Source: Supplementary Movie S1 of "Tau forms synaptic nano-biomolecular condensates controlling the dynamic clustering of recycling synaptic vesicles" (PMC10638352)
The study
The authors use single-molecule super-resolution imaging in live cultured mouse hippocampal neurons to follow synaptic vesicles of different pools, and test what the protein Tau does in their organization.

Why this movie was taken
It is a representative raw acquisition for the method sdTIM (subdiffractional tracking of internalized molecules). Neurons express VAMP2-pHluorin, a vesicle protein with a GFP-type tag. They were stimulated for 5 min in high potassium with a very low dose (100 pM) of anti-GFP nanobodies carrying the far-red dye Atto647N, which are taken up into recycling vesicles, then washed, left 10 min and imaged at 37 °C with oblique illumination. Grey spots report the Atto647N nanobody; the pHluorin channel used to locate presynapses is not shown. Single panel, probably untreated wild-type neurons (not stated for this movie). Images were acquired every 20 ms; the file has 200 frames with a printed clock from 0.0 to 39.8 s, about 0.2 s per frame. Scale bar 2 µm.

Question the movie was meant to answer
Where are the labelled recycling vesicles along the neuronal processes, and how, if at all, do they move over time?

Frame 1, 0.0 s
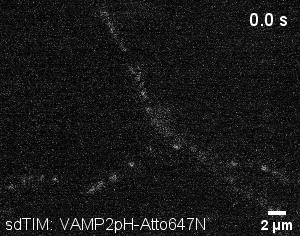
Hippocampal axons store neurotransmitter in synaptic vesicles, which cluster at presynaptic boutons strung along a thin process. When high potassium depolarizes the axon, calcium entry makes vesicles fuse, which exposes the VAMP2-pHluorin tag on the inner side of their membrane to the medium. Anti-GFP nanobodies can bind it there, and endocytosis then carries VAMP2 and nanobody back inside. After the wash and 10 min rest, most Atto647N signal should therefore report VAMP2 in vesicles that recycled during the stimulus, although some may sit in endosomes or remain on the surface. In other work, synapsin-based condensates or cross-links hold bouton vesicles, while a mobile share spans several boutons [PMC2908741]. Recycling vesicles in such axons moved in short bouts of about 1 µm that needed actin and survived microtubule loss [PMC7578807]. The movie asks which behaviour these vesicles show; Tau, a microtubule-binding protein, might influence either.

At this moment the axons already hold internalized nanobody, sparsely, as the 100 pM dose intends. Compact spots, probably one or a few labelled vesicles each, lie in rows tracing several thin processes, with dark gaps between them. Some label forms short streaks and a hazier stretch where processes seem to converge, perhaps denser or out-of-focus vesicles. Without the pHluorin channel I cannot assign spots to boutons, and a single frame cannot separate held from travelling vesicles.

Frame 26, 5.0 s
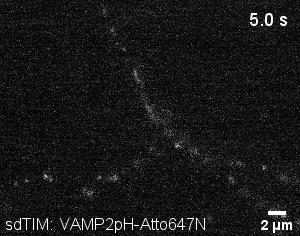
Recycled vesicles mostly stay on the same stretches of axon during these 5 s, but the label within those stretches keeps rearranging. Atto647N recurs beside the convergence of the processes, at the right-hand process and at one site on the lower branch, as expected if boutons hold vesicles in a condensate that allows local jostling. Elsewhere the pattern is less stable: the continuous streak on the lower branch has separated into distinct patches, and the isolated spot nearer the convergence has faded.

On the far-left process one label can be followed from frame to frame. It moves about 1.2 µm toward the convergence between roughly 1.2 and 4.2 s, then stops there as the brightest spot, while a neighbour about 1 µm farther out holds its place. Because one moves and the other does not, the sample has not drifted; a vesicle probably took a short diffusive or actively driven step and was held again. Dye flicker or focus could still explain the fainter changes. No run longer than this is visible, and the label stays confined to the processes, consistent with axonal membranes carrying it rather than free nanobody.

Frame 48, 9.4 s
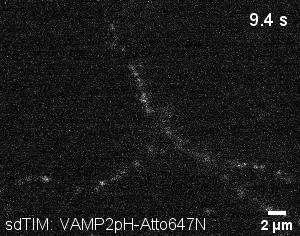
Recycled vesicles now show two behaviours side by side: some stay at fixed sites while others travel 1–2 µm along the axon. On the far-left process one bright Atto647N site persists throughout the interval, so the shift I noted there earlier did not begin a continuing run. On the lower branch a cluster holds its place for over 3 s. The patch farther out, near a bend in the axon, divides at about 6.5 s: part of its label moves outward by more than 1 µm, and part moves inward toward the held cluster. By 9.4 s that inward-moving label, about 1.5 µm short of the cluster, is brighter than the cluster itself, which has dimmed. This looks like vesicles leaving one site in opposite directions, not release from the cluster.

On the upper right-hand process a spot travels about 1.7 µm toward the convergence between 6.0 and 9.2 s, through intermediate positions at roughly 0.5 µm/s. On the crowded upper process the inner label seems to shift outward by about 2 µm, though neighbours overlap there. The spot beside the convergence, which I took as recurrent, has faded. Slow directed bouts or diffusion along the axon could both carry vesicles this far.

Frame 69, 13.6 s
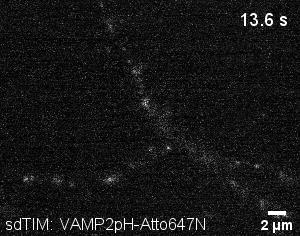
The axon now shows vesicles leaving one site and stopping at another, beside sites that keep their label. On the lower branch, the inward-moving label I noted earlier reaches the cluster by about 10.8 s, having covered some 2.5 µm in 4 s. Atto647N then stays within a roughly micrometre-long stretch, loosening into two or three points before forming one compact cluster at 13.6 s, as expected if the site captures vesicles and lets them jostle.

The far-left process does the reverse. Its persistent site loosens from about 10 s, and label moves some 1.6 µm outward between 10.2 and 12.4 s, at roughly 0.7 µm/s, until it joins label that was already held there. The brightest part remains at that site through 13.6 s, while fainter label spreads toward the convergence.

On the upper right-hand process, label runs about 3 µm away from the convergence between 9.4 and 12.4 s, close to 1 µm/s. Two labels meet near its start, so I cannot say which one leaves, but the steady pace suggests active transport. On the upper process, one site keeps its label throughout these 4 s, so the bright points there are steadier than I suggested.

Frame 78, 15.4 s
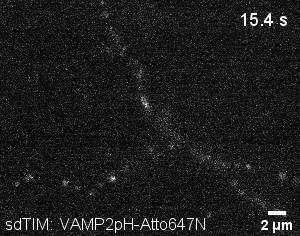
Label stays anchored in some stretches of axon while weaker label appears or shifts beside it, as expected if presynaptic condensates hold most vesicles but exchange a few with the axon. On the lower branch, the main Atto647N cluster shows two neighbouring points at 14.0 s, but its brighter part then stays put and is compact at 15.4 s, while faint points appear up to about 3 µm farther out. The persistent upper-process site only changes shape along the axon.

Other label moves in both directions. The far-left cluster opens into two spots about 1.5 µm apart, and the next patch shifts almost 1 µm toward the convergence by 14.2 s, then holds. On the upper right-hand process, a spot approaches the convergence by nearly 1 µm between 14.4 and 15.4 s, through intermediate positions. Its pace fits a brief motor-driven step, but diffusion or neighbouring vesicles flickering could produce it too.

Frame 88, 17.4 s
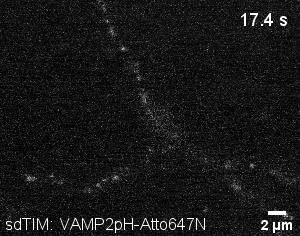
Short excursions along the axon often reverse now, which suggests that many vesicles are loosely confined and can leave a site briefly without committing to transport. On the upper right-hand process, the spot that had approached the convergence goes back outward by roughly 0.8 µm between 16.0 and 17.0 s. The patch next to the far-left cluster likewise gives up most of its earlier inward shift, moving about 0.7 µm outward between 16.0 and 16.8 s. Diffusion within a tether or condensate, or brief two-way pulls, would give such returns.

Other label does not turn back. Between the far-left process and the lower branch, a faint spot moves nearly 2 µm toward the convergence by 16.4 s, at over 1 µm/s, fast enough to suggest active transport. At the persistent upper site the label divides at about 15.8 s. One part stays while the other moves inward, and by 17.0–17.4 s label sits about 1.8 µm nearer the convergence. The site's weakening is therefore probably a partial departure.

The lower-branch cluster holds its place until 17.0 s, then dims into a row along the axon by 17.4 s; faint points already recurred along that row, so this need not be release. The spot beside the convergence recurs, so its earlier fading was not a permanent loss.

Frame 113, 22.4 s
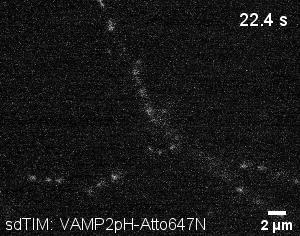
On the upper process, label that left the outer group settles at an inner site and becomes dominant there, the clearest hint yet of vesicles changing holding sites. At 17.4 s Atto647N is nearly as strong at the inner position as at the group about 2 µm farther out. Both carry label through 19.4 s, joined at times by a streak, and by 20.0 s the inner site dominates and holds its place. Diffusion or a short driven step followed by capture fits this gradual handover. Because the two overlap, some of the change may be vesicles brightening in place.

Retention prevails elsewhere. On the lower branch, brighter label appears roughly 2 µm outward at 19.0 s, yet the original site is compact again by 22.4 s, so the dimming I noted was not lasting release. The far-left site persists, and the site on the lower right-hand process fades at 21.6 s but reappears essentially in place. The upper right-hand spot drifts inward by about 1.2 µm by 20 s, then wavers there. Beside the convergence, label wanders back and forth by about 1.5 µm along a short curved path, as a vesicle would inside a fine axon segment.

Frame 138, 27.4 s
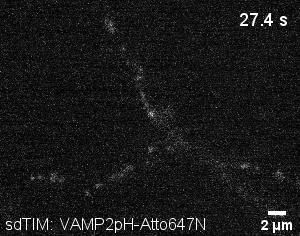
The axon's vesicles on the lower branch now leave tight clustering and spread along the process, suggesting their hold has loosened. The Atto647N cluster, compact at 22.4 s, shifts toward the convergence by about 1 µm and becomes diffuse by 24.8 s, then fans out. By 27.4 s part of it lies back near the old site and part about 1.7 µm farther in, forming a streak about 3 µm long. The spread is gradual with no single spot leading it, so several vesicles diffusing apart fit best. At 25.8 s the streak nearly joins the label beside the convergence, supporting my guess that those points lie on a fine axon segment, probably this branch's continuation.

Retention and slow transport occur beside this. Farther out on the branch a compact spot holds its place throughout, as does the inner upper-process site, consistent with stable capture. On the upper right-hand process one spot moves away from the convergence by nearly 2 µm between 23.4 and 27.0 s, at about 0.5 µm/s, while a brighter neighbour stays put. A slow driven bout or biased diffusion could explain it. The lower right-hand site dims from 23.2 s and is barely above the haze by 27.4 s; bleaching, focus or dispersal could explain this.

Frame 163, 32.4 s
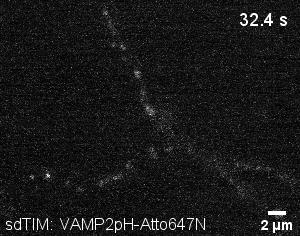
Vesicles on the lower branch stay spread out, but as a row of preferred sites, which suggests local holding points rather than free diffusion along the axon. From 28.2 s the streak resolves into about three patches across roughly 4 µm, recurring at nearly the same positions through 32.4 s. A faint label beside the outermost patch does leave. It moves about 1.7 µm farther out between 29.4 and 31.0 s, at about 1 µm/s, while the patch itself stays lit. In similar axons, single vesicles in active bouts moved at a median near 1 µm/s [PMC7578807], so this is probably such a bout. The inner upper-process site wavers by about half a micrometre yet persists, supporting capture.

Farther left, label moves nearly 2 µm toward the convergence and forms a compact spot by about 30 s; this is sharper at 32.4 s, about 0.7 µm back outward. On the upper right-hand process, the dominant spot changes position by about 1.6 µm, but both positions carry label at 28.2 s, so one vesicle need not have travelled.

Compact label returns on the lower right-hand process from 29.0 to 31.6 s, about 1 µm nearer the convergence than the earlier site. Label also forms an arc from the lower branch past the convergence, strengthening the case for a continuous fine axon there.

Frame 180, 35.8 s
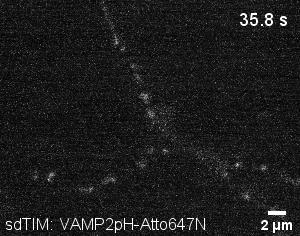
The axon now loosens some vesicle groups without emptying them, and exchanges label between its segments. The inner upper-process site keeps its Atto647N through 34.6 s while a faint streak grows outward from it. By 35.2 s label about 1.5 µm farther out has brightened as the inner site dims by about a quarter, so part of its vesicles have probably moved. Outer vesicles brightening would look similar.

On the lower branch, the patches recur in place until about 34 s. The inner one then drifts about 1.2 µm toward the convergence, while label from the outermost shifts outward by more than 1 µm. Meanwhile a spot from the far-left process runs the other way: from 33.8 s it travels around the bend and up the lower branch by nearly 3 µm in about 2 s, close to 1.5 µm/s. By 35.8 s these two labels almost meet. Such a pace, when most label moves about half a micrometre in several seconds, points to a vesicle in active transport. My "preferred sites" are therefore temporary.

The far-left cluster loosens, then tightens almost in place by 35.8 s. The lower right-hand process is now brightest about 2 µm farther out than at 30 s. The innermost spot on the upper right-hand process stays put, so retention still prevails.

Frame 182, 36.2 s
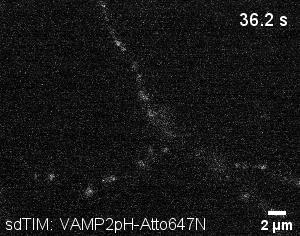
The axon holds most of its recycled vesicles in place over these 0.4 s. The spots beside the convergence, the far-left cluster and the inner upper-process site all keep Atto647N at nearly the same positions, as expected if their vesicles are confined at this timescale.

The clearest change is at the outer end of the lower branch, where a faint streak becomes a compact spot by 36.0 s and stays compact at 36.2 s. The streak consists of two labels about 0.6 µm apart: the one that ran in from the far-left process and the one that shifted outward along the branch. They now come together at the bend. Each needs to move only about 0.3 µm, within reach of a vesicle travelling at 1 to 1.5 µm/s, the upper range seen for single vesicles in similar axons [PMC7578807]. Whether they now share a holding site or only overlap in the image cannot be told from this. No new run starts in these frames.

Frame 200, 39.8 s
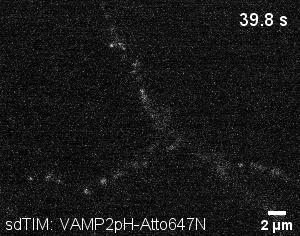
The axon ends the movie still holding recycled vesicles at favoured sites while other label keeps spreading and regrouping. At the outer end of the lower branch, Atto647N stays within about 0.5 µm of its site until 38.6 s, then divides. Part shifts slightly outward, and part moves inward through intermediate positions to join fainter label already there, leaving two compact spots about 2 µm apart by 39.8 s. From 37.4 s faint label fills the stretch toward the convergence, nearly continuous by 39.2 s, which strengthens the case for a single fine axon there.

The inner upper-process site smears by 38.0 s and stays weak. The compact spot at 38.6 s lies almost 2 µm farther out, where label had brightened at about 35 s, so the dominant holding site has changed. The lower right-hand process loses its spot by 37.4 s to a faint streak along the axon, consistent with dispersal, bleaching or defocus.

Over 40 s these vesicles show mainly retention with local, reversible mobility, broken by occasional runs of about 2–3 µm that end at or near other label. Total label on the processes barely changes, so bleaching or focus loss cannot explain the general pattern. This movie alone cannot test Tau's role.

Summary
Depolarized hippocampal axons fuse vesicles, exposing VAMP2-pHluorin to the Atto647N nanobody, then retrieve both by endocytosis. In other work, synapsin holds vesicles at boutons, while freed recycling vesicles move in short actin-dependent bouts rather than along microtubules [PMC7578807]. Here most label stays at favoured sites for seconds, and a minority travels 2–3 µm before stopping or joining other label.

The lower-branch cluster receives label from farther out at 6.6–10.8 s, is compact at 13.6 and 22.4 s, fans out by 27.4 s and forms about three patches by 32.4 s. On the upper process, label moves from an outer to an inner site between about 15.8 and 20.0 s, then the outer site regains label from about 35 s and dominates by 38.6 s. The upper right-hand process shows runs in both directions (6.0–9.2 and 9.4–12.4 s) and small reversing excursions (14.4–17.0 s). Loose confinement with occasional directed bouts explains this best. Immobile spots rule out sample drift, and the total label is nearly constant; flicker and overlap still blur single events.

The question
The movie answers partly. The labelled vesicles lie in spots and short streaks along thin processes. Averaged over time, the far-left process and lower branch form one continuous fine axon reaching the convergence. Most label stays within about 1 µm of its site for several seconds. Some does not: about 3 µm outward at 1 µm/s (9.4–12.4 s, upper right-hand process), nearly 2 µm outward at 1 µm/s (29.4–31.0 s, lower branch) and about 3 µm inward at 1.5 µm/s (33.8–36.0 s, far-left process to lower branch). Most followed label moves only about half a micrometre in 3 s, so these runs are probably active.

Spots can often be linked from one 0.2 s frame to the next, but identities are lost where they cross or merge; tracking at the original 20 ms is needed there. No run crosses the whole field. Without the pHluorin channel, held sites cannot be called boutons. Tau's role is untested.

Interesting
1. The lower-branch cluster fans out over about 3 µm (24.8–27.4 s), then forms separate lasting patches. Vesicle clusters may loosen and re-form without new stimulation. Confidence is moderate that vesicles moved, low that a condensate loosened. Test by tracking at 20 ms alongside tagged synapsin, with and without synapsin loss.

2. Runs of 2–3 µm at about 0.5–1.5 µm/s often begin beside a site that keeps label and end where other label sits (6.6–10.8, 10.2–12.4, 33.8–36.0 s). Neighbouring sites may exchange vesicles by short active bouts. Confidence is moderate that the runs are real, low about the machinery. Test with latrunculin and nocodazole separately, with the pHluorin channel marking boutons.

3. Label near the convergence stays hazy throughout. Averaged over time it forms a band about 1–2 µm wide with a side bulge, against about 0.6 µm for the fine axons. It could be a thicker or out-of-focus process, fast-diffusing vesicles, or VAMP2 and nanobody still on the surface. Confidence is high that the haze persists, low about its cause. Test with focal stacks, and by stripping or quenching surface nanobody before imaging.

